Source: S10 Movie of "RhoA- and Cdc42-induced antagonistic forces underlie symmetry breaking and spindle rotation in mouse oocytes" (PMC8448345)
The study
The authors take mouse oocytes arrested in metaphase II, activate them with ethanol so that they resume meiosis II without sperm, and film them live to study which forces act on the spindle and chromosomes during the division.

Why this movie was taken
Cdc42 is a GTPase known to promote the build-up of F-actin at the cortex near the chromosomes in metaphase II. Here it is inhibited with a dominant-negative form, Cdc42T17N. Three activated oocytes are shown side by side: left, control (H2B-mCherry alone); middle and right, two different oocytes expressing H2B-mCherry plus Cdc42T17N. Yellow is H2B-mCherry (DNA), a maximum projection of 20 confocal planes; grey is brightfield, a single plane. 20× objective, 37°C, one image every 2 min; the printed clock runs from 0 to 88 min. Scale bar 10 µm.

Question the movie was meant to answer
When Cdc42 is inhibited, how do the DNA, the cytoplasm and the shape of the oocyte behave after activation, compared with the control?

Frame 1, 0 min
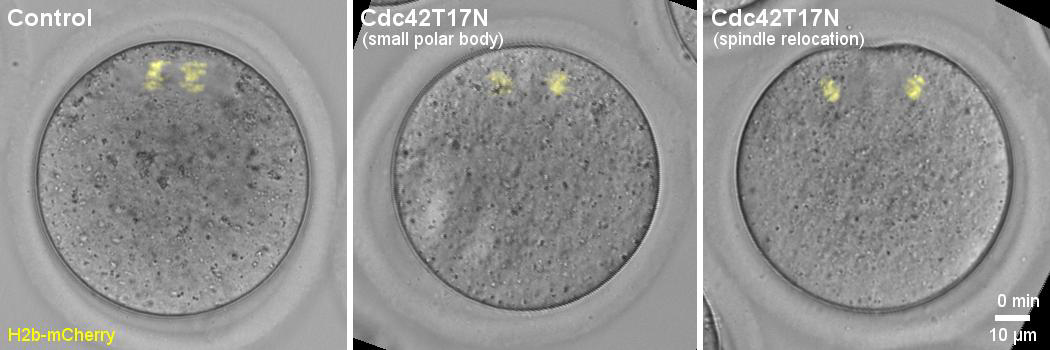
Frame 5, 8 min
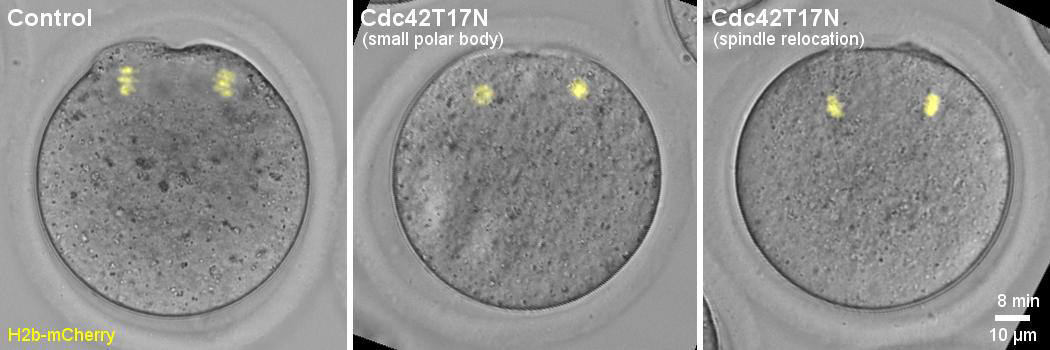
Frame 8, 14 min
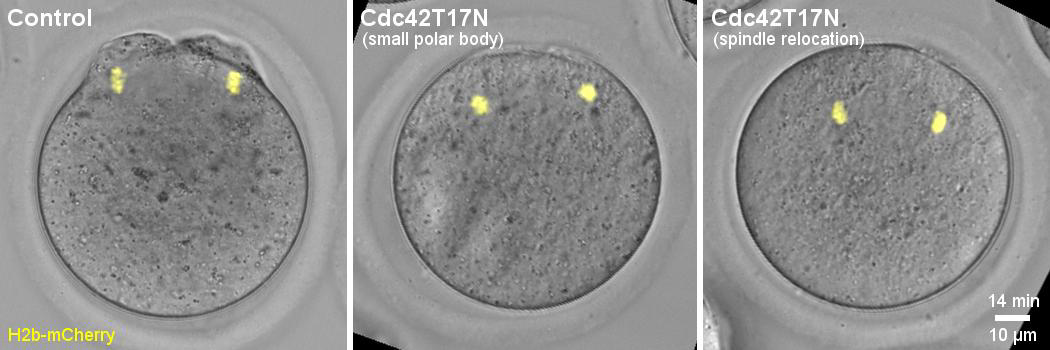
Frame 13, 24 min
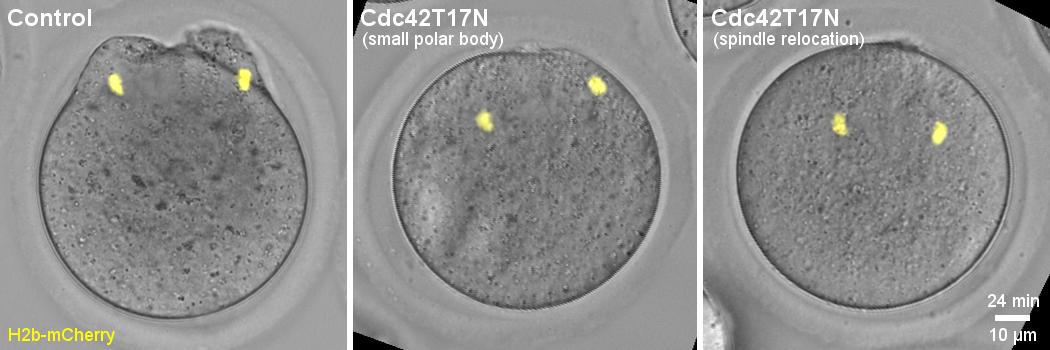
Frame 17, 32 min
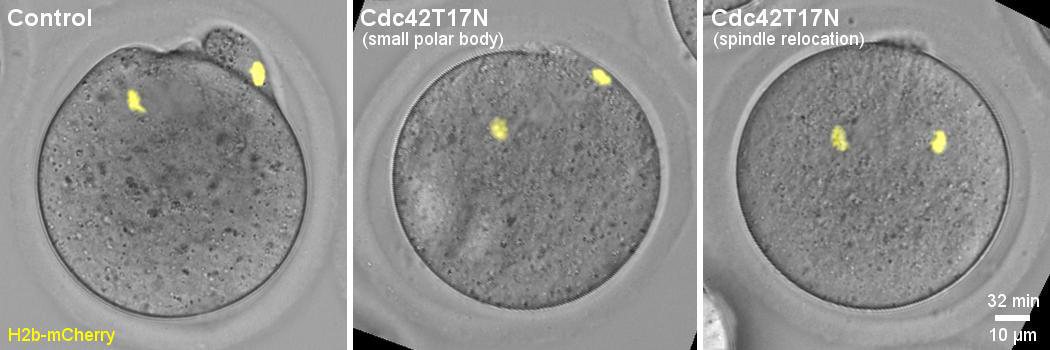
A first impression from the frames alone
The intact anaphase spindle rides inward with circulating cytoplasm, about 18 µm, and stops when the stream stops. Seen: both H2B-mCherry sets leave the cortex together at nearly constant spacing (about 29 µm from 8-10 min). They follow the inward granule stream in direction and roughly in speed, and stop near 48-50 min as it dies. Known: in metaphase II the Arp2/3 actin cap drives central flow toward the cap, holding the spindle at the cortex. Inference: anaphase produces an opposite stream that can carry a spindle away once Cdc42-dependent cortical holding is lost. Cdc42 activity may then be needed to resist the cell's own flow rather than to make it.

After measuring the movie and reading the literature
Without Cdc42, egg's own stream carries spindle inward
In the one filmed mouse egg whose spindle left the edge when Cdc42 was blocked, the whole dividing spindle moved inward at about the speed of the flowing cytoplasm and halted as the flow faded, a behaviour the source paper already reports, measures and tests.

What is not settled comes first. No bead or mid-course block exists on film, and ROCK inhibition stops furrow and flow together, so drag by the stream is not separated from a push by the furrow. Only one relocating oocyte is filmed.

In that oocyte (1 of 1) the observation holds. The midpoint between the DNA clusters goes from 25 to about 8.5 µm from the cell centre by 40-50 min at nearly constant spacing. The cell does not drift. Spindle speed averages 0.37 µm/min at 8-48 min, against 0.40 for granules between the clusters, 0.33 below and 0.31 above; all drop to half speed at 42-44 min. The spindle thus leads granules above and below by about 10%, a small difference in the refuting direction. Frame-to-frame changes correlate weakly with granules below (0.25), and late motion not at all. Only the midpoint stops; the left cluster continues and the spindle tilts.

The interpretation is supported mainly by the paper's drug tests. In the S10 control an inward stream of 0.35-0.40 µm/min leaves the midpoint peripheral. In the one S11 Cdc42T17N oocyte with ROCK inhibitor there is almost no stream and no relocation. Three measurements go the other way: the middle Cdc42T17N oocyte has late flow without inward midpoint motion; the S7 control sinks early much faster than its stream; and the S10 control and the S11 oocyte also sink briefly ahead of theirs. Lengthening in a round cell accounts for the S10 and S11 cases but only about 1 µm of the 16.5 µm relocation; it was not tested for S7.

The paper already reports this. It finds relocation in 8 of 27 Cdc42T17N oocytes with reversed flow, proposes that Cdc42-dependent cortical F-actin counteracts that flow, correlates spindle and flow speed (r = 0.607), and rescues relocation with Y-27632 (Fig 6, S5 Fig). Its reviewer responses discuss the same rivals, its model pushes the spindle midpoint inward, and S1 Fig times the flow reversal to invagination. An earlier paper had Cdc42T17N detaching metaphase II spindles (7 of 18). What remains new is one local slip measurement. The first reader rediscovered, correctly, the paper's main Cdc42 result.

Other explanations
1. Direct push on the midzone by the furrow, granules following. Same timing and ROCK dependence. For: slight spindle lead; the paper's own model prescribes inward velocity at the spindle midpoint as furrow pushing. Against: no furrow is seen in contact with the sunken spindle, and granules above, between and below all move. About 20% as main cause; not excluded.

2. Geometry of an elongating spindle in a round cell. In the relocating oocyte it predicts 25.2 to 24.0 µm by 10 min and about 24 µm later, against 8.6 observed, so not the main cause. It predicts more than the 3.3 µm sinking in S11 and accounts for the S10 control's early 3 µm. It was not computed for S7, so the S7 sinking remains unexplained here.

3. Whole-cell drift or roll: rejected; stable outline, opposite side flow.

4. Spindle moves itself and stirs the cytoplasm: about 5%. Against: control flow persists while the midpoint stays put. Lags cannot exclude it.

5. Stronger flow alone: contributory. Paper: 0.31 in relocating versus 0.21 µm/min in small-polar-body oocytes, but many controls match it.

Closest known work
PMC8448345 (source, opened) is the nearest: same phenomenon and inference, larger n, drug tests. Left as new: only a local slip value in one oocyte.
PMC3690527 (opened): Cdc42T17N detaches the metaphase II spindle partly or fully in 7/18 oocytes and removes the cap; no flow-driven relocation in the passages read.
Yi et al. 2011 and Wang et al.: not found by search; known only through the source paper.
PMC6168559, PMC7341875 (abstract openings only): post-anaphase migration toward the cortex, the opposite direction.

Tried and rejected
Drift and roll. Overlay bias: DNA masked, known shift recovered, windows above and below give similar speeds. Lag order: uninformative. Geometric sinking: about 1 µm of 16.5. S6 as further controls: no brightfield, tracking failed. S7 control measured: sinks faster than its stream early, counted against. Checks gave no usable result.

